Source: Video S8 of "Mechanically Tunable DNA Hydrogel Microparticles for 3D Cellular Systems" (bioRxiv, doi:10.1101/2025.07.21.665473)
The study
The authors make cell-sized gel beads entirely from DNA, by linking star-shaped DNA building blocks (nanostars) inside water-in-oil droplets. They vary the nanostar design, including the number of arms, measure the beads' mechanical properties, and place beads carrying a cell-binding peptide (c[RGD]) into 3D cell cultures.

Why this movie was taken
It is one of four time-lapses, one per nanostar design, each following a bead in a spheroid of primary mouse liver fibroblasts; this one shows the 4-arm design. Cells and beads were grown together in hanging drops (overnight or 2 days), then the spheroid was embedded in alginate for imaging. Yellow is td-Tomato expressed by the fibroblasts; green is the ATTO-488-labelled DNA of the bead. Single-panel confocal overlay taken from time-resolved z-stacks (1 µm steps, 20x objective). The printed clock runs from 0 h to 14 h over 15 frames, so about 1 h per frame. Scale bar 20 µm.

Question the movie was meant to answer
How do the shape and size of a 4-arm DNA bead inside a fibroblast spheroid behave over several hours, if they change at all?

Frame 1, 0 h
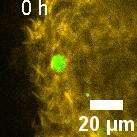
The fibroblasts have packed into a cohesive spheroid and enclosed a bead made only of DNA, roughly the size of a small cell. Primary liver fibroblasts in hanging drops settle, adhere to one another and to the matrix they secrete, and pull on both through integrins coupled to actomyosin. The bead's c[RGD] peptide offers those integrins a grip. The bead itself is a network of 4-arm nanostars held together by base pairing, so cells could squeeze it, stretch it, drag it or, with secreted nucleases, erode it. A stiff, stable network should keep its shape and volume; a soft or rearranging one should deform, and a degraded one should shrink or dim.

At the start, the ATTO-488 DNA forms one compact, smooth-edged body about 10 by 11 µm, only slightly longer than wide, so any load from the overnight or 2-day co-culture has left little distortion in this view. It lies about one bead diameter inside the spheroid margin, with td-Tomato signal on all sides, and thin fibroblast processes extend from the margin outward. A DNA-positive speck a few micrometres wide sits deeper in the tissue, probably a small bead or a fragment. Whether the fibroblasts are gripping the bead through RGD cannot be told from this frame.

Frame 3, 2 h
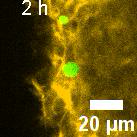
The fibroblasts are reorganising around the bead, but the 4-arm network keeps its size and recovers a round outline. The DNA body moves about 7 µm inward in the first hour, yet the margin beside it moves in by about the same distance, so the bead is no deeper in the tissue. In the second hour it moves about 3 µm along the margin. It is slightly oval at first, longer and tilted at 1 h, and close to circular at 2 h, about 10 µm across. That rules out sustained flattening or strong erosion in this view, although the small change in outline could also come from bead rotation or a different optical section.

The matched shift of bead and margin fits spheroid drift as well as actomyosin-driven compaction. A second, smaller DNA bead, about 6 µm wide, appears near the margin by 1 h, and its separation from the main bead grows from about 22 to 30 µm. A simple sideways drift would not do this, so cells are probably moving the beads relative to each other, though out-of-plane rotation remains possible. Two rim-bright round bodies, cells or large blebs, bulge at the margin beside the bead at 1 h. By 2 h they are replaced by td-Tomato-bright, stretched fibroblasts next to both beads. The deeper DNA speck has left the view.

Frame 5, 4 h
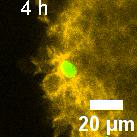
Fibroblasts now closely border the bead, and its 4-arm network goes from round to oval with no clear loss of size. The outline is slightly flattened at 3 h and by 4 h is a tilted ellipse of about 8 by 11 µm. The sectioned area stays close to that at 2 h, and the DNA remains bright, so squeezing or stretching fits better than erosion. A rotated bead or a different section could also give this outline.

From 3 h, td-Tomato-bright cell material cups the bead's margin-facing side and spreads beneath it, while a rounded, rim-bright cell or large bleb bulges beside it. The flatter flank faces this bulge, so the neighbours are probably pressing or pulling on the bead, perhaps through RGD-bound integrins, although force and adhesion are not visible. The main bead ends less than 2 µm from where it was at 2 h. The second bead separates to about 40 µm at 3 h, then leaves view, further evidence of tissue rearrangement.

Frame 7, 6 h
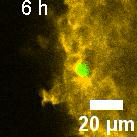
Fibroblasts keep remodelling the tissue around the bead, and the 4-arm network stretches further, then partly rounds up with a smaller section. The bead lengthens to about 8 by 12 µm at 5 h with little change in area, but measures only about 8 by 10 µm at 6 h. Such reversal fits an elastic network whose load eases as its neighbours move, though rotation could produce it too. The DNA section drops by about a fifth between 5 and 6 h, and only the long axis shortens. The signal stays bright, so an end-on turn or a different optical section is as plausible as compression or early erosion, and loss of material is not established.

The rounded cell or bleb beside the bead is no longer recognisable by 5 h, weakening the case for steady pressing from that side. td-Tomato-bright material still hugs the margin-facing side and underside. The bead moves about 9 µm inward as the adjacent margin also retreats, which could be actomyosin compaction or spheroid drift. Farther along, a bright, irregular protrusion remains outside, so the margin does not retreat uniformly.

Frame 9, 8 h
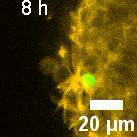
The fibroblasts keep reorganising around the bead, and its 4-arm network again elongates and rounds up without fragmenting. It is a tilted oval of about 7 by 11 µm at 7 h and about 8 by 9 µm, slightly angular, at 8 h. Repeated recovery fits a resilient gel under changing loads, though rotation could mimic it. The section holds steady from 6 h, at roughly 70% of its starting area, so the earlier drop has neither reversed nor continued. The bead still looks bright, but bright fibroblast signal overlaps it at 8 h, so brightness is a poor test of erosion here. One view cannot separate volume loss from compression or a different optical section.

The bead moves about 6 µm inward and along the margin by 7 h, then only about 1 µm. The margin and the bright outer protrusion shift the same general way by 7 h, so tissue movement or spheroid drift probably carries the bead. By 8 h a td-Tomato-bright, branched fibroblast or cluster abuts its margin-facing side, well placed to pull through integrins. Round bodies that were only faint haze outside the margin at 7 h are clearer at 8 h. They may be cells or blebs swelling outward, or bodies coming into focus.

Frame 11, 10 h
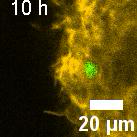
The fibroblasts close ranks outside the bead, and its 4-arm network stays whole and compact, elongating slightly again. The bead is nearly round at 9 h (about 8 by 9 µm) and about 8 by 10 µm at 10 h, so its section has not shrunk further. Another mild change of shape fits a resilient gel under changing cell loads, or a turning bead. The DNA looks dimmer and much grainier from 9 h, partly because less td-Tomato signal now overlaps it. td-Tomato in the deeper tissue falls only modestly and is no noisier, so the change is mainly in the bead's own signal. Bleaching, a less favourable depth or early DNA loss could each explain it.

The bead barely moves by 9 h, then shifts about 5 µm along the margin by 10 h, as td-Tomato-bright cell material thickens against its outer side. Those cells may carry it, although spheroid drift could too. The dim rounded bodies are gone by 9 h and the margin there is continuous, so they were transient or have left the plane. Fibroblasts still probe outward: a broad protrusion at 9 h becomes thinner by 10 h, and a slender process about 13 µm long extends from a rounded cell farther along.

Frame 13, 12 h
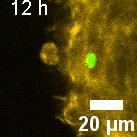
The fibroblasts outside the bead retract or leave the plane, while the 4-arm network stays in one piece and becomes its narrowest yet. The bead is nearly round at 11 h (about 8 by 9 µm) and about 6–7 by 10 µm at 12 h, lengthened roughly parallel to the margin. Its section is slightly larger at 12 h than at 11 h, so it has lengthened as it narrowed. That fits stretch along the margin or squeezing across it, though a turned bead could look the same. In other fibroblast spheroids, soft sensor beads near the edge also lengthen along the surface, where a contractile outer shell is under tension (PMC6329783). The DNA signal is bright and even again at 12 h, so the dimming from 9 h was not permanent bleaching or DNA loss, and probably came from depth or focus.

The bead moves about 6 µm along the margin by 11 h, then only 2 µm. The td-Tomato-bright mass outside it narrows to a band by 11 h as the adjacent margin draws in about 5 µm, perhaps through actomyosin contraction, and has largely left view by 12 h. A lacy protrusion outside at 11 h gives way to a rim-bright round body, possibly the same cell rounding up or a large bleb.

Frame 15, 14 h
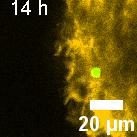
The bead shifts along the margin as its DNA section becomes round but much smaller, so smooth elastic recovery alone does not explain it. The bead stays about 6 by 10 µm and moves about 1 µm by 13 h, then shifts about 8 µm and ends 6–7 µm across. Mainly the long axis shortens, fitting a bead turned end-on or cut nearer its pole, though partial relaxation is possible. The section falls by about a third in this last hour, to under 40% of its starting area. Turning alone is a poor explanation for the whole change. If the bead began about as deep as it was wide and this is its full cross-section, keeping its volume would need a depth of more than 20 µm. So either the plane misses the bead's middle or the bead has lost volume. The DNA stays bright, smooth-edged and whole. Because size and position jump together, a different depth, or even a different bead, cannot be excluded without the z-stack.

The outer round body has faded to a dim, ragged remnant by 13 h, when a td-Tomato-bright, ring-like cell or cluster lies between bead and margin. By 14 h only a thin bright band lies there, and a dark hollow ringed by td-Tomato, probably a cell's unlabelled interior, sits nearby. The bead's neighbours are still rearranging and may carry it, although drift could contribute.

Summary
Fibroblasts in this spheroid pull on one another and their matrix while enclosing a bead of base-paired 4-arm DNA nanostars. Its c[RGD] should offer their integrins a grip, though adhesion and force are not visible. At 0 h the bead was smooth and nearly round, about 10 by 11 µm. It was round at 2 h and a tilted oval by 4 h (8 by 11 µm), with td-Tomato-bright cell material cupping its margin-facing side. It was clearly elongated at 5, 7 and 12–13 h, only mildly oval at 6, 8 and 10 h, nearly round at 9 and 11 h, and ended round but small at 14 h (6–7 µm). It never visibly fragmented. Meanwhile the nearby margin retreated unevenly, protrusions and rounded bodies came and went, and the bead ended about 23 µm from its start, at nearly the same depth. Compaction, cell rearrangement and spheroid drift could all have contributed.

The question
The movie answers partly. The 4-arm bead's visible outline changes repeatedly and reversibly: its length-to-width ratio is about 1.1 at 2 h, 1.4–1.5 at 5 h, 1.1 at 9 h, 1.5 at 12–13 h and 1.1 at 14 h. This fits a deformable, resilient network under changing cell loads, but a turning oval bead could look similar. Its visible section falls in steps: within about 10% of the start to 5 h (apart from a small dip at 3 h), near 70% at 6–8 h, 60–75% until 13 h, then under 40% at 14 h. Rotation alone would need an implausibly deep bead at 14 h, so either the plane misses its middle or it lost volume. The DNA stays whole and sharp-edged, so erosion is not evident, though DNase I can digest DNA nanostar gels within hours (PMC13439265). In the companion movies a 3-arm bead is indented and becomes lobed, while a 6-arm bead about twice as wide stays nearly round with little change in section. The 4-arm bead looks intermediate, from one bead each. Bead volume from the z-stacks would settle this.

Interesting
1. The bead moves inward as far as the adjacent margin retreats (about 22 µm), keeping a similar depth at 0 and 14 h. The tissue may be compacting with the bead as a passenger; low to moderate confidence, because drift would do the same. In another fibroblast line, spheroids compacted mainly in the first 24 h and blebbistatin reduced this without abolishing it (PMC6329783). Track other beads and nuclei in 3D on both sides of the spheroid, with and without blebbistatin.

2. Bright fibroblast material repeatedly lies on the bead's margin-facing side (3–4, 8 and 10–11 h). Outer cells may preferentially grip or wrap it; low confidence, since margin cells may simply look brighter than deeper ones. Compare beads without RGD, stain active integrin and paxillin, and test whether local cell contact predicts the bead's long axis.

3. Rounded bodies appear transiently at the margin (1, 3–4, 8 and 12 h). These could be blebs, rounding or dividing cells, or dying cells; their recurrence is fairly clear, their identity uncertain. Use faster imaging with nuclear and apoptosis markers, and test whether ROCK inhibition removes them.

